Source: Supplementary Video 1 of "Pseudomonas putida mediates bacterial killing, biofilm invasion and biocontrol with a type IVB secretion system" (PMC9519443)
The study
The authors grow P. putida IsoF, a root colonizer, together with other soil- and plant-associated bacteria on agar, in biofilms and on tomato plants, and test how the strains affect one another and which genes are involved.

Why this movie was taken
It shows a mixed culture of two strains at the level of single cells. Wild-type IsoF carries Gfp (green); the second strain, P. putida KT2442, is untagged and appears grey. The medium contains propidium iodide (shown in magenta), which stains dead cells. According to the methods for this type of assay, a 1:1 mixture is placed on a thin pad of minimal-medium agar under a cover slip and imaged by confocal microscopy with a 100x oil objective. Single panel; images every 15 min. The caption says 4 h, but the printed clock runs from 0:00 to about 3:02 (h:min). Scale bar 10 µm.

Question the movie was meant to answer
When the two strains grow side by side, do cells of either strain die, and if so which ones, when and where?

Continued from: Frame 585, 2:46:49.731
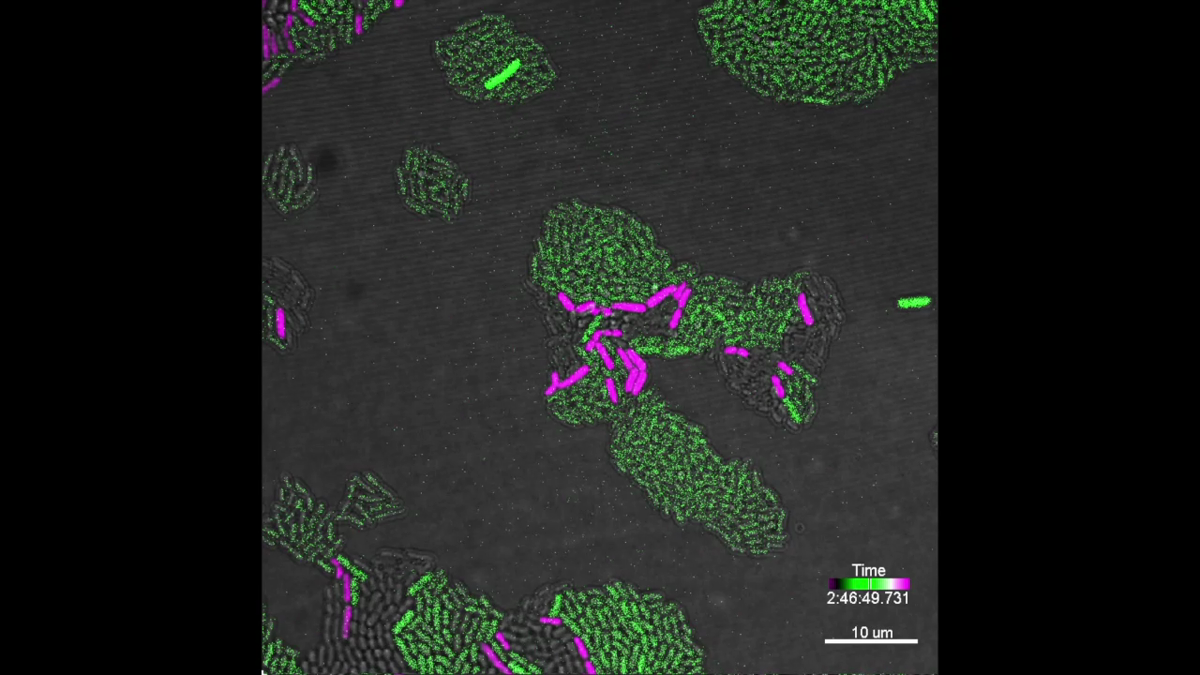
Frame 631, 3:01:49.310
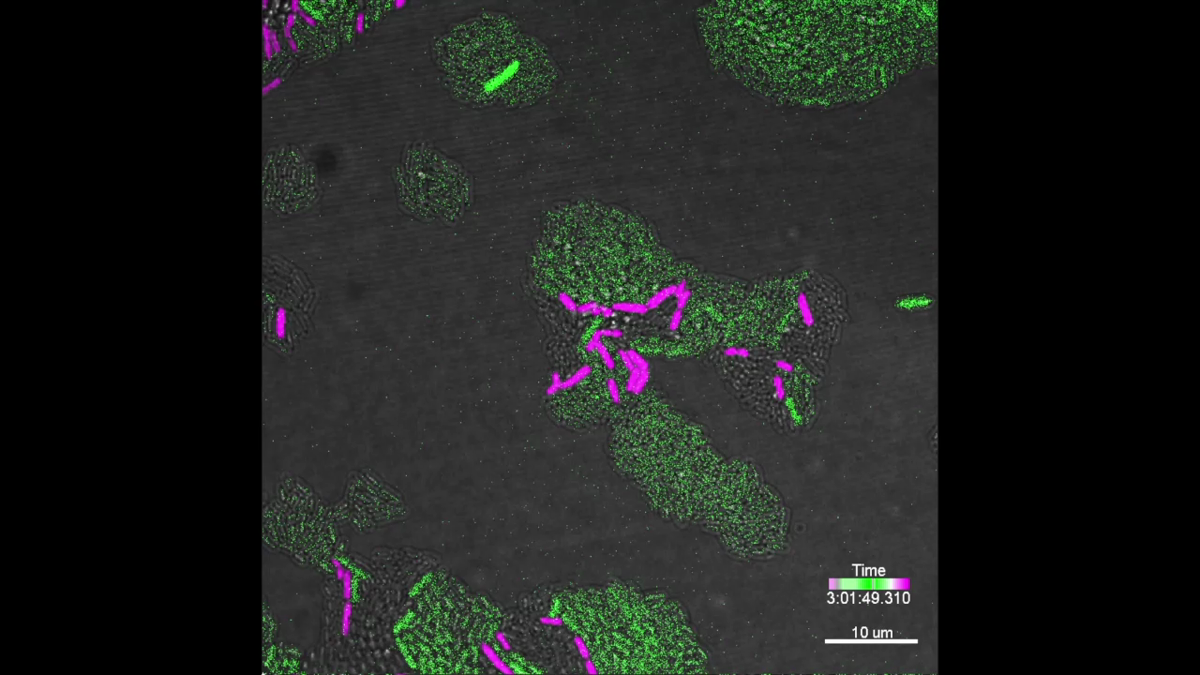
IsoF has made no clear new kill in these last 15 minutes, although its attack has left a fringe of dead KT2442 along many shared borders. The propidium iodide-filled rods are essentially the same ones as before, and the corpses on the central flank now blend together, more likely from defocus than from another death. Both strains still seem to creep outward: the long IsoF patch and the KT2442 side of the right-hand cluster have each advanced slightly, so KT2442 behind the front is probably still alive and growing.

Over the three hours, recognizable deaths fell on KT2442 alone, one or a few cells at a time, nearly always at or close to IsoF, with no clear IsoF casualty. That pattern fits contact-dependent injection with self-immunity. IsoF's type IVB secretion system, which kills other Gram-negative bacteria on contact, is the leading candidate, although its genome also holds a type VI cluster (PMC13600407). The movie cannot tell them apart; IsoF mutants lacking either machine would be the test. Why the visible straight lower-left border was spared, with not one stained rod along it, remains open.

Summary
Two pseudomonads, both long classed as *P. putida*, compete for space on agar, and one kills the other at shared borders. Wild-type IsoF and KT2442 both grow into clonal patches, initially without visible damage (0:00). By 0:16, the first KT2442 rods touching IsoF have filled with propidium iodide, so their envelopes leak. Killing continues cell by cell, reaching both lower patches by 0:31. About a dozen rods are stained by 0:46, including a row of four along the upper IsoF patch. Several fronts are hit by 1:31, then killing slows. Few victims are added after 2:16, while faintly stained cells fill with dye, and no clear new kill appears by 3:01. Corpses keep their rod shape, while many KT2442 cells behind them exclude the dye. Free IsoF patches gain about a quarter in area in a half-hour early on but only about a tenth around two hours, probably from nutrient or oxygen limitation. The pattern fits repeated chance hits by a contact-dependent weapon to which IsoF kin are immune. IsoF's antibacterial type IVB secretion system is the leading candidate, though its genome also encodes a type VI cluster (PMC13600407).

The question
Yes, cells die, and those that can be identified are KT2442; no IsoF cell is clearly stained. Deaths begin between 0:00 and 0:16, and most victims lie against or very near IsoF, often between IsoF cells (0:16, 0:46, 1:31, 2:16). IsoF patches that meet each other show no staining at their junctions.

The movie clearly answers which strain dies and when, and largely where. It only partly supports the cause: no KT2442 group is isolated from IsoF as a control, a very short-range toxin remains possible, and focus shifts plus 15-min gaps leave some contacts uncertain, especially at field edges. It cannot identify the weapon.

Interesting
1. No KT2442 rod is stained along the visible long, straight lower-left border in three hours, whereas wedged cells die readily. Several IsoF rods lining this border stay bright and undivided from about 1:01, so inactive attackers are one guess; the number of attackers per cell or KT2442 defence could also matter. The contrast is clear, the cause unknown. Tracking contact time and neighbour number, and repeating with IsoF lacking its type IVB or type VI system, would test this.

2. Corpses persist as rods for over two hours. The row under the upper patch gained no stained neighbour until 1:31, and that one lay in a gap in the row. Corpses may shield living KT2442 and slow killing, as shown for a type VI attacker whose victims lyse slowly (PMC7274471). I am confident of the persistence, less of the shielding here. Comparing kill rates behind intact corpses and behind gaps would test it.

3. A few IsoF rods do not visibly divide yet exclude the dye: a lone cell and a very bright one inside the upper-middle patch for three hours, and others against KT2442 for two hours or more. The bright rod stays about 5 µm long while its dividing neighbours grow dimmer, as expected if it keeps undiluted Gfp. Growth arrest is likely, dormancy a guess. KT2442 contact cannot be the only cause, since the first two touch no KT2442. Fresh medium and single-cell tracking would show whether they resume growth.

